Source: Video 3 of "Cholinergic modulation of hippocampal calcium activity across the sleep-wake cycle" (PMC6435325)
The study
The authors image calcium in neurons of the CA1 region of the hippocampus in freely behaving mice, using a miniature head-mounted microscope and an implanted GRIN lens. They ask how this activity relates to behaviour, sleep and acetylcholine signalling.

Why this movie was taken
It is part of the drug tests with scopolamine, which blocks muscarinic acetylcholine receptors, in adult wild-type mice. Virus-delivered GCaMP6f (shown in grey, brighter when calcium rises) labels CA1 neurons in cell bodies and dendrites. Four labelled panels: A, vehicle and B, scopolamine, each injected into the abdomen (i.p.); C, vehicle and D, scopolamine, each injected into the dorsal hippocampus (i.h.) through a cannula on the imaged side. Vehicle was recorded first, then drug: 15 min after i.p. injection (1.5 mg/kg) or 30 min after i.h. injection (1 µl of 2 µg/µl). Imaging was at 20 frames per second; the caption gives the time as 20 s. No clock or scale bar is seen in the supplied frames. The mouse's behaviour during these clips and the brightness scaling are not stated.

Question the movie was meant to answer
Does calcium activity in CA1 neurons differ between vehicle and scopolamine, for each injection route?

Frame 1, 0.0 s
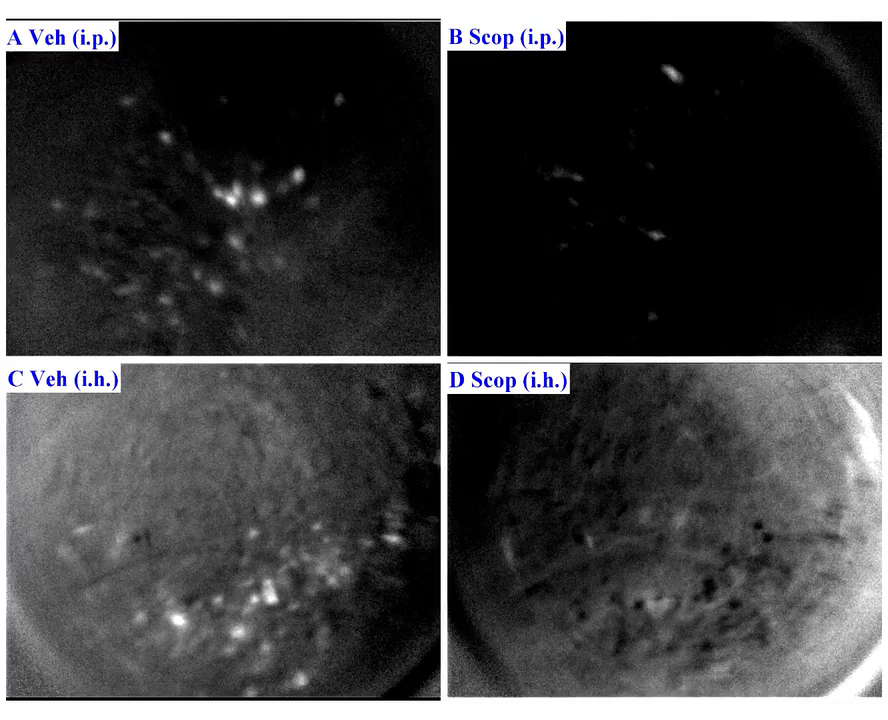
CA1 pyramidal neurons, probably most of the labelled cells here, turn entorhinal and CA3 input into spikes. Spiking opens voltage-gated calcium channels, and GCaMP6f reports the calcium that enters; synaptic NMDA receptors and internal stores can add to it. A rise outlasts its spikes by hundreds of milliseconds, so a bright soma has probably just fired, often in a burst. From other work, acetylcholine from the medial septum and diagonal band acts on M1 receptors to close potassium channels, making pyramidal cells more excitable, while other muscarinic receptors tune interneurons and transmitter release. Scopolamine removes this control, throughout brain and body when given i.p. but mainly near the cannula when given i.h., so the pairs test whether a local block is enough.

Under vehicle, many CA1 somata already hold raised calcium: a tight cluster plus scattered cells after i.p., and a broad band after i.h. Under scopolamine, only a few somata or short processes stand out after i.p., and after i.h. mostly faint patches among dark, soma-sized spots. Those spots may be cells below their reference fluorescence if the display is background-corrected. This fits reduced activity, but one instant with unknown scaling and behaviour cannot establish it; repeated transients must.

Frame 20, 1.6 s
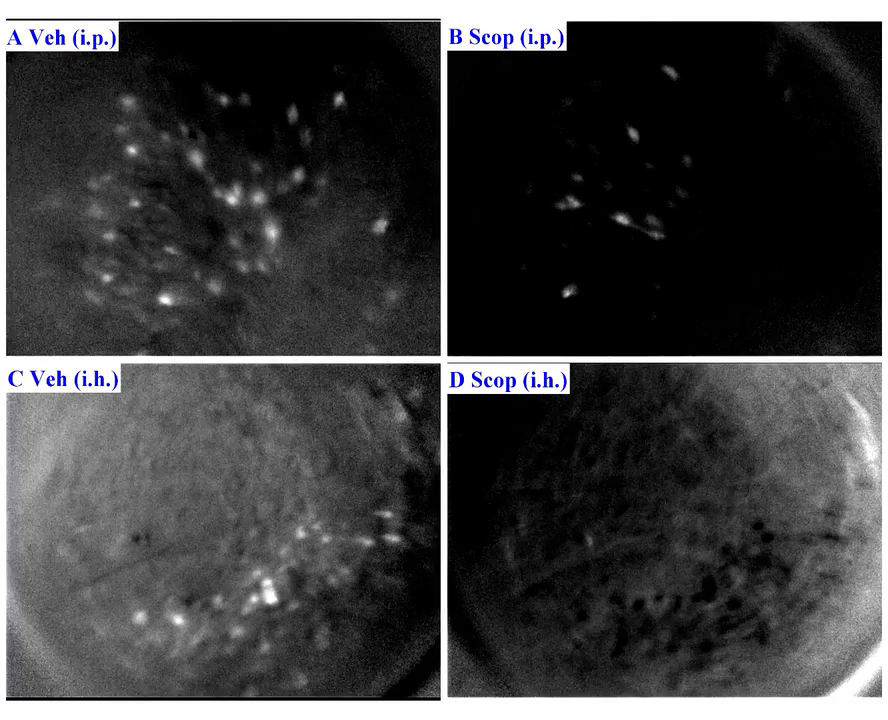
CA1 neurons in the i.p. vehicle recording are recruited in quick succession: previously dim somata across the field gain calcium from about 0.6 s, more join at 0.8 and 1.1 s, and most are still raised at 1.6 s. A GCaMP6f rise takes only about a tenth of a second, so this half-second spread points to staggered shared excitatory input rather than one volley. After i.p. scopolamine a smaller group rises, mostly by 0.8-1.1 s, including a soma apparently joined to a thin process, so muscarinic block leaves these cells able to respond, presumably to glutamate. The similar timing means nothing, since the recordings are separate.

After i.h. vehicle, activity changes hands: several somata low in the band decay while others, toward the field edge and then mid-band, rise. After i.h. scopolamine no soma clearly brightens. Two faint patches above the band lose contrast with their surroundings, as calcium from earlier firing clears, while the general background also sinks. Most of the dark spots, and one dark streak, lie exactly where somata and a process are active under vehicle, which makes it likely that they are the same neurons, now below a reference level shared by both recordings.

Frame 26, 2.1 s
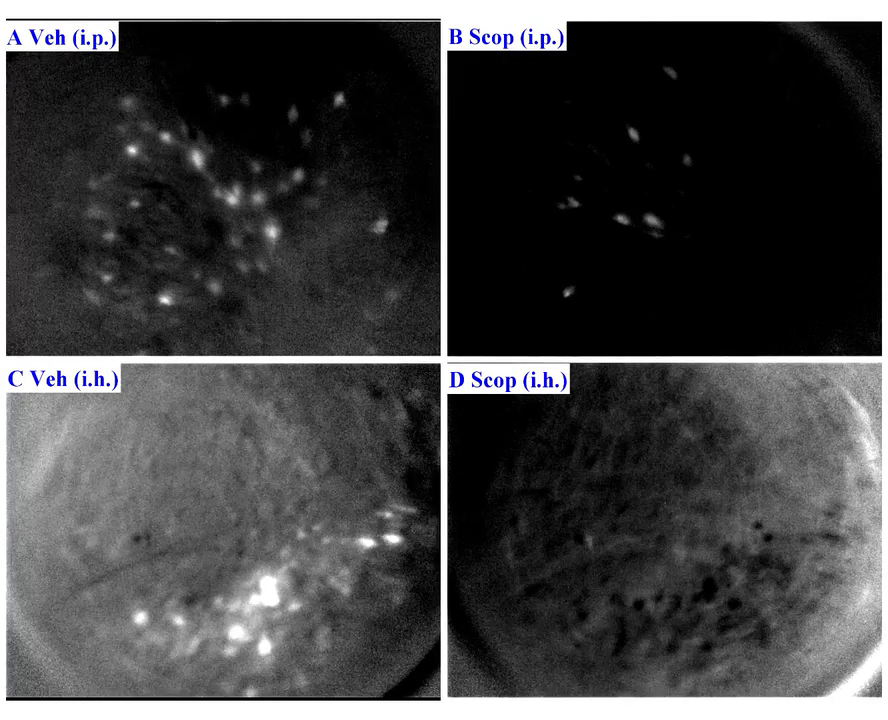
CA1 neurons in the i.h. vehicle recording fire in a local burst: by 1.8 s the mid-band cluster and two somata just below it gain calcium sharply, while cells at the field edge strengthen and some in between decay. The glow around the cluster then shrinks by 2.1 s but its somata stay bright. That glow is probably dendrites and out-of-focus neighbours, and shared CA3 or entorhinal input could recruit such a patch.

After i.p. vehicle, the earlier shared event is mostly decaying as calcium is pumped out and GCaMP6f releases it, although one soma at the cluster's upper edge rises. After i.p. scopolamine most cells also fade. The thin process dims faster than the somata, as its larger surface relative to volume would predict, while one soma beside it brightens, so firing is not abolished.

After i.h. scopolamine no comparable burst appears. The darkest spot lies where the vehicle burst is brightest, suggesting normally active neurons gone quiet, perhaps against a reference shared by both recordings.

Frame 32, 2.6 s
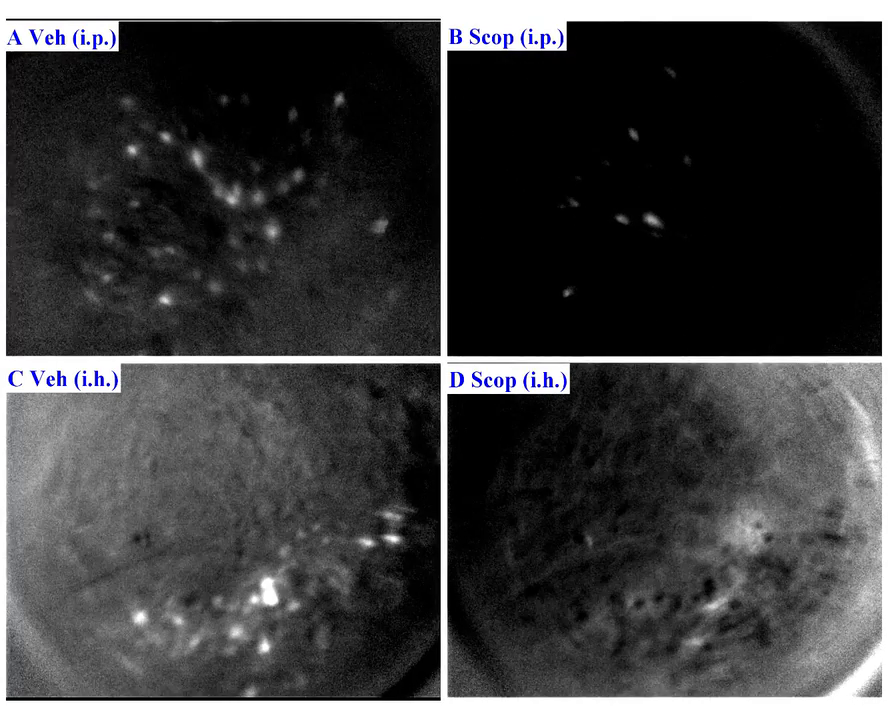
CA1 tissue under i.h. scopolamine now produces its own calcium rise, so the local block has not silenced it. By 2.3 s a diffuse patch brightens beside the two dark spots above the band, short streaks light up next to the darkest spot, and a small patch below the band rises with them; all are stronger by 2.6 s. No crisp soma emerges, so the source is probably dendrites, axons or out-of-focus cells driven by glutamate. Focus or tissue movement is less likely, because neighbouring dark spots hold position. Those spots stay dark inside the glow, so their neurons have apparently not joined in. The darkest one is only partly overlain by the adjoining streak: its core keeps its contrast, so its own calcium has not visibly recovered.

The i.h. vehicle burst is subsiding: the glow and the somata below the cluster fade, while the cluster core stays near display saturation, which could hide its decay. One neuron at the field edge strengthens, continuing the turnover. Both i.p. recordings mostly decay; after scopolamine the brightest soma outlasts its neighbours, suggesting a larger calcium load or further spikes.

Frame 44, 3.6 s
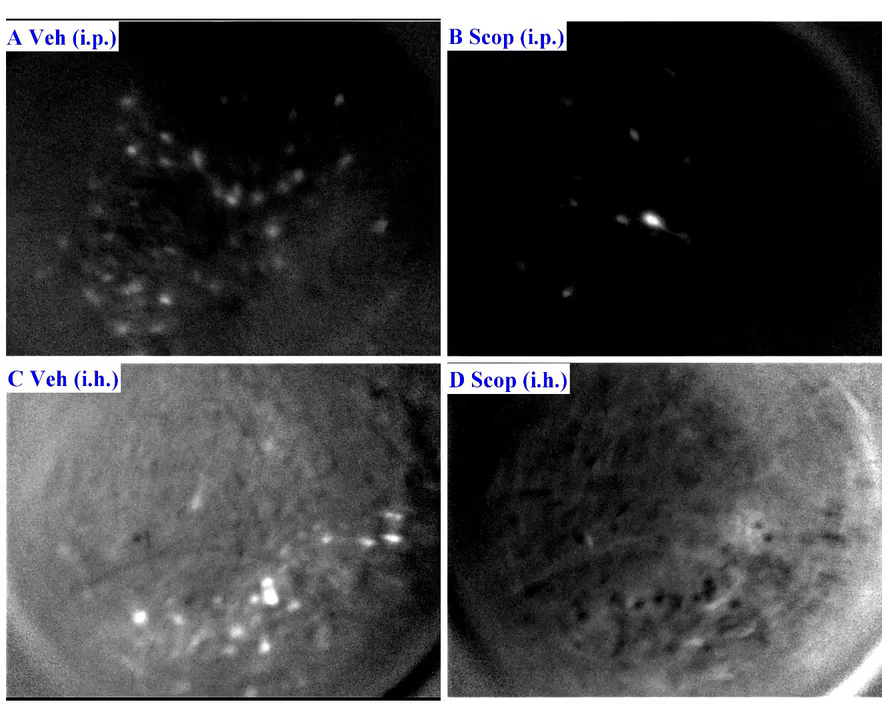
A neuron above the active band under i.h. vehicle fires in isolation: its soma and a long curved process gain calcium together by 2.9 s, peak near 3.1 s, then fade, the process before the soma. Spikes backpropagating into a dendrite would explain this, though an axon is possible. Near the field edge another soma rises by 3.4 s while the mid-band cluster stays saturated, so activity keeps changing hands.

After i.p. scopolamine, the brightest soma gains calcium again by about 3.1 s and its attached process relights, pointing to renewed firing rather than slow clearance. Most neighbours fade, so muscarinic block leaves this cell able to fire repeatedly while few others join.

Under i.p. vehicle, a second group low in the field rises from 3.4 s as the first decays, probably a different ensemble receiving input.

After i.h. scopolamine, the streaks lose calcium, but the diffuse patch peaks near 2.9 s, dips by 3.3 s and is rising again at 3.6 s. It gains against its immediate surroundings, so background alone cannot explain it; the source is probably being driven again. The dark spots persist, and no crisp soma has joined.

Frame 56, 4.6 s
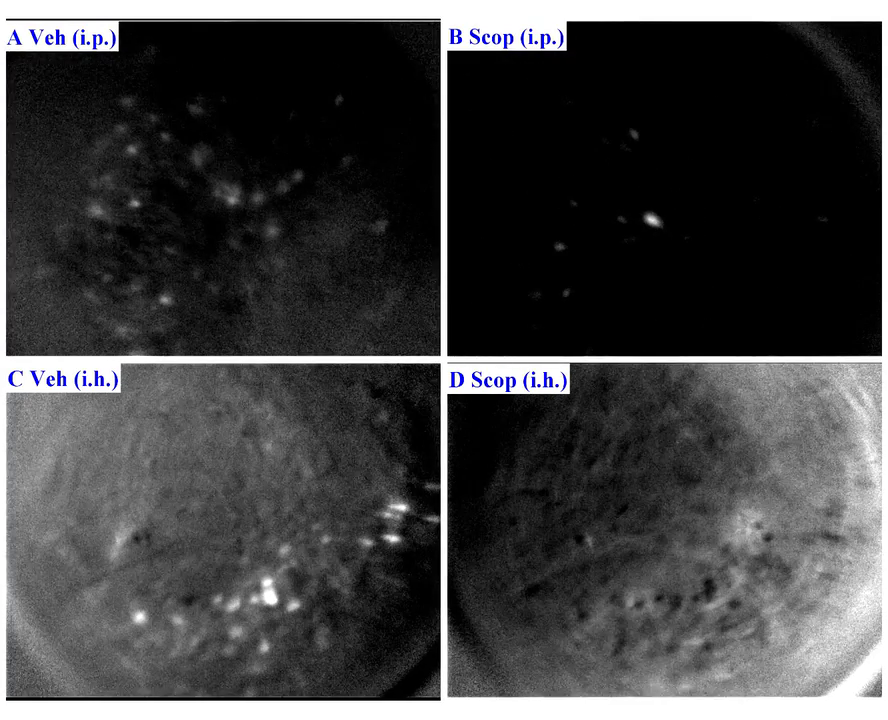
CA1 neurons under i.h. vehicle keep passing activity between cells. One soma high in the field gains calcium by 3.9 s and has largely lost it by 4.1 s, suggesting one spike or a short burst. Somata flanking the still-saturated cluster rise by 4.1-4.4 s, and more cells join at the field edge, as expected if shared input recruits neighbours. An elongated structure beside two dark spots builds until about 4.4 s, probably a dendrite or out-of-focus cell. A dark spot also sits in this band and holds its contrast throughout, so dark spots under scopolamine need not mean drug silencing.

Under i.p. vehicle, the low group fades while somata along the cluster's flank and upper edge rise, so a different set is now active. After i.p. scopolamine, the brightest soma dims and its process fades first, but a previously quiet soma fires by 4.4 s.

After i.h. scopolamine, the diffuse patch reaches a second peak at 3.9-4.1 s, as strong as the first, and then starts to clear. It rises against its immediate surroundings, so calcium is likelier than background. The source is out of focus or spread through dendrites, since no crisp soma joins.

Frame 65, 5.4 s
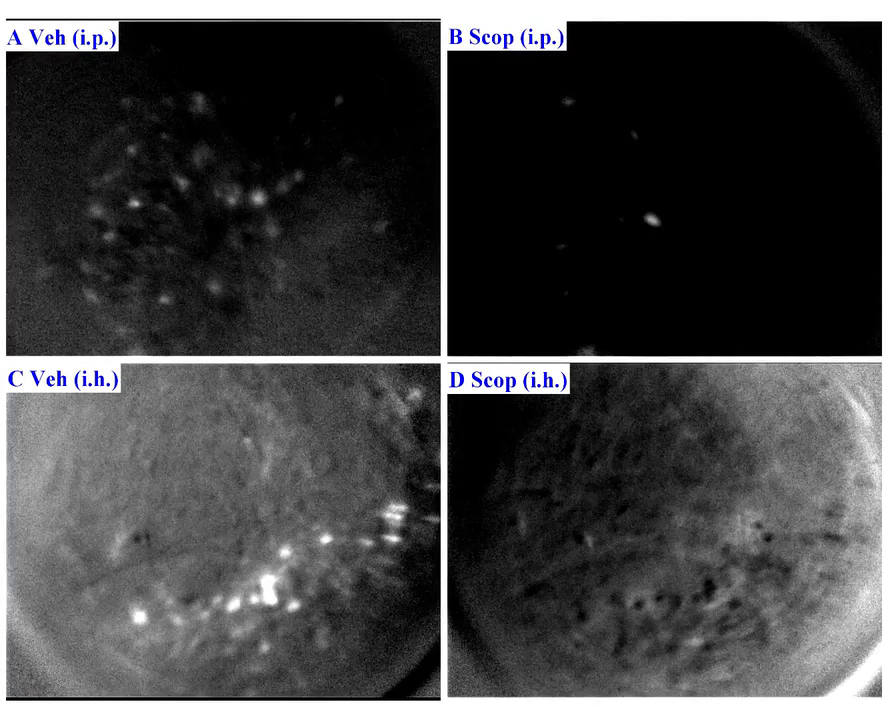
CA1 neurons under i.h. vehicle fire a second local burst. A soma between the field edge and the cluster gains calcium by 5.1 s. By 5.4 s its neighbour nearer the cluster, the cluster itself and somata on its flank have risen together. CA1 pyramidal cells excite one another only sparsely, so staggered CA3 or entorhinal drive is likelier than cell-to-cell spread. The saturated core enlarges, suggesting fresh spikes, although glow from neighbours could add to it. An elongated structure higher in the field, probably a dendrite, brightens by 5.1 s and partly fades by 5.4 s.

Under i.p. vehicle, one flank soma rises from 4.9 s as its bright neighbour fades, and others join near the top and low in the field, so turnover continues. After i.p. scopolamine, most small signals fade by 4.9 s and the brightest soma slowly clears calcium, but by 5.4 s a site that flashed near 3.4 s fires again more strongly, so firing persists in few cells.

After i.h. scopolamine, the diffuse patch clears slowly even against its surroundings, so this is calcium recovery and not just drift. By 5.4 s a compact spot above the band and the patch below the band each gain a little calcium, so weak local firing continues.

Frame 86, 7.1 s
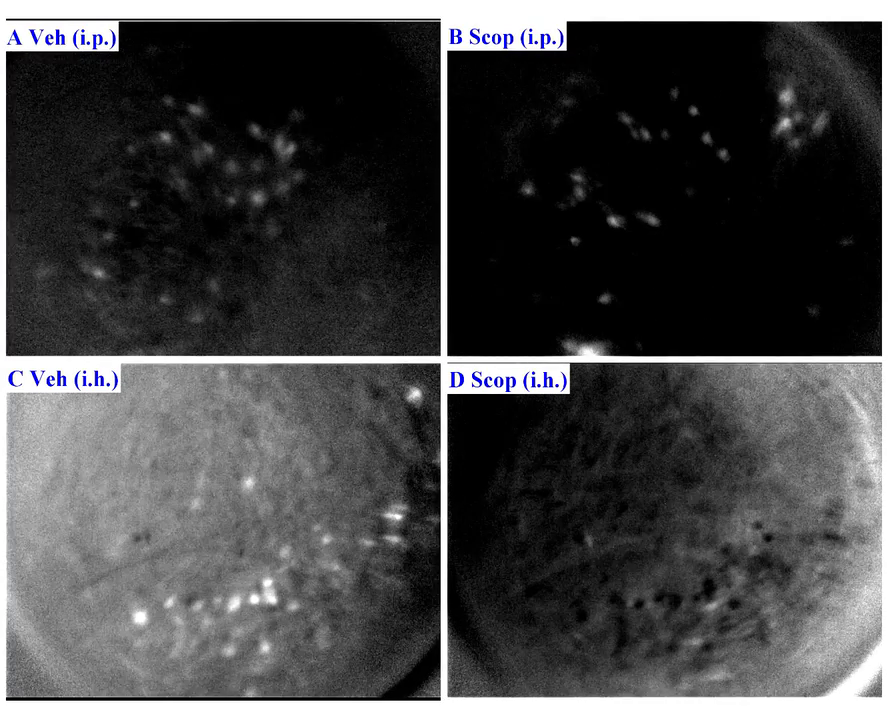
CA1 neurons under i.p. scopolamine are now recruited as a population. Only a few cells are active until 6.1 s; then a group near the lens rim and a bright cluster at the opposite edge build up, and scattered somata join one after another, most of them at 6.9-7.1 s. Recruitment takes most of a second, much longer than the sensor's rise, so input that keeps arriving and reaches cells at different times is likelier than one synchronous volley. My earlier "firing in few cells" was thus only a quiet spell: muscarinic block has not removed widespread recruitment. The rim glow also rises, so out-of-focus fluorescence contributes.

Under i.h. vehicle, a neuron with a curved process, probably the one that fired near 3 s, fires again: soma and process rise by 5.9 s, peak near 6.1 s, then fade. A second soma beside it fires by 6.6 s, while the cluster core shrinks as calcium clears.

Under i.p. vehicle, activity shifts toward the cluster's upper edge. Under i.h. scopolamine, dark spots persist and the diffuse patch fades slowly. The patch below the band gains calcium again near 6.4-6.6 s, and no crisp soma fires.

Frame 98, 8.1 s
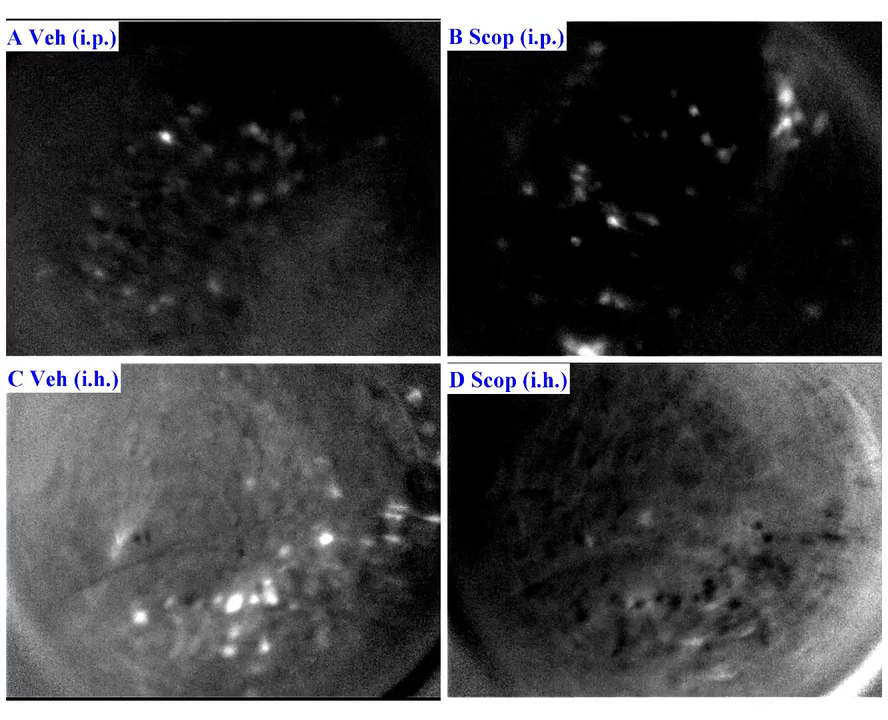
CA1 neurons under i.h. vehicle keep recruiting different cells. By 7.4 s a soma beside a recently active one gains calcium together with a process above it, then largely fades by 7.9 s, as after a short burst. A soma between the cluster and the field edge then rises steeply to near saturation by 8.1 s, while one cluster soma strengthens. The elongated structure beside the two dark spots builds again from 7.6 s; its return suggests renewed activity in a dendrite or out-of-focus cell.

After i.p. scopolamine, recruitment is widest at 7.4-7.6 s, then several somata clear calcium while the group near the field edge stays bright, perhaps through further spikes. Under i.p. vehicle, one upper soma fires by 7.4 s and stays raised as most others decay.

After i.h. scopolamine, a soma-sized body brightens above the band by 7.6 s, peaks near 7.9 s and is already clearing at 8.1 s. Its size, quick rise and slower fall are what a single firing neuron should show, so a cell can still fire under local block. Nothing bright occupies its place in the vehicle clip.

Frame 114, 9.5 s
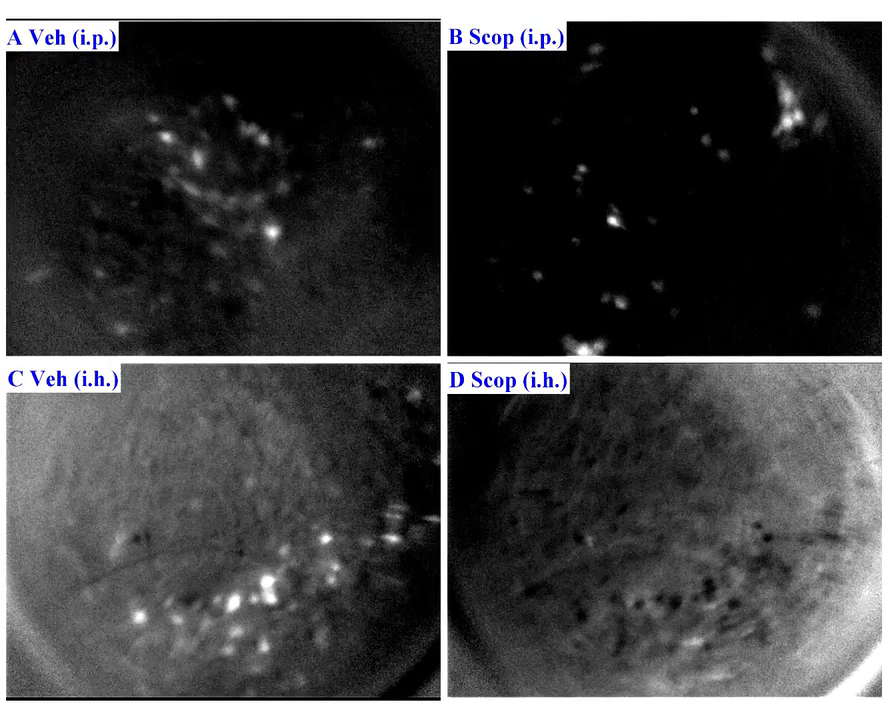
CA1 neurons under i.p. vehicle hand activity to a new ensemble. A soma on the cluster's lower flank gains calcium from 8.4 s and is among the brightest by 9.0 s. An arc of somata and short processes then strengthens through 9.5 s, as many cells lower in the field fade. This staggered build-up over about a second suggests sustained shared input rather than one synchronous volley.

After i.p. scopolamine, the population event keeps clearing, but several previously quiet somata low in the field light up by 8.4 s, peak near 8.7 s and then decay. The field-edge group stays bright, so some cells probably keep spiking.

Under i.h. vehicle, part of the cluster and several somata flanking it gain calcium at 9.0-9.2 s, another patch-wide recruitment, while the elongated structure and somata higher in the field lose calcium.

After i.h. scopolamine, the soma-sized body has lost about two-thirds of its calcium signal since 7.9 s. This steady fall against its surroundings fits GCaMP6f after a short burst and cannot be put down to background drift. The patch below the band brightens again by 9.2 s, and the dark spots persist.

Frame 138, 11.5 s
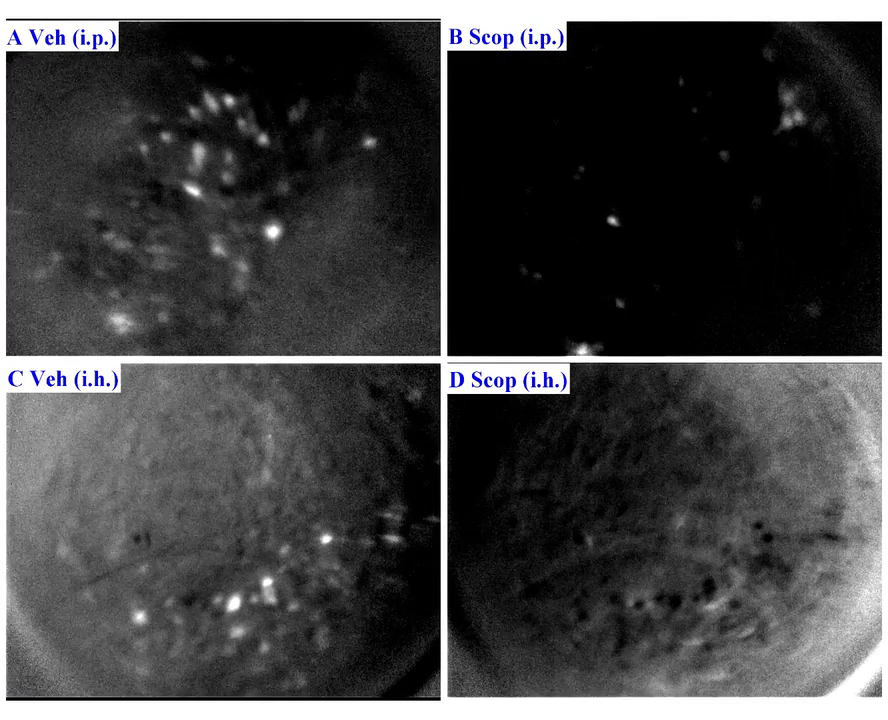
CA1 neurons under i.p. vehicle turn a gradual build-up into a more synchronous event. Between 10.0 and 10.5 s, somata along the cluster's upper edge, inside it, below it and low in the field gain calcium together, while the arc of processes dims. So many separated cells rising within about half a second suggests shared excitatory input, possibly a sharp-wave burst. Most then clear slowly, but another scattered group low in the field strengthens by 11.5 s.

After i.p. scopolamine, the population event drains away: the field-edge group and most scattered somata fade, with few replacements.

Under i.h. vehicle, a streak high in the field, probably a dendrite, flashes at 10.5 s, and an outlying soma rises by 10.7 s then fades. A flank soma and one toward the field edge fire by 11.0 s, while the cluster core stays near saturation.

After i.h. scopolamine, a soma-sized body above the band fires sharply: it brightens by 10.0 s, peaks at 10.2 s with a thin process rising from it, and has lost most of its signal by 11.5 s. Its brightness on this display rivals vehicle somata, so firing under local block is sparse rather than absent. The body was not active in the vehicle clip, so different cells may be firing.

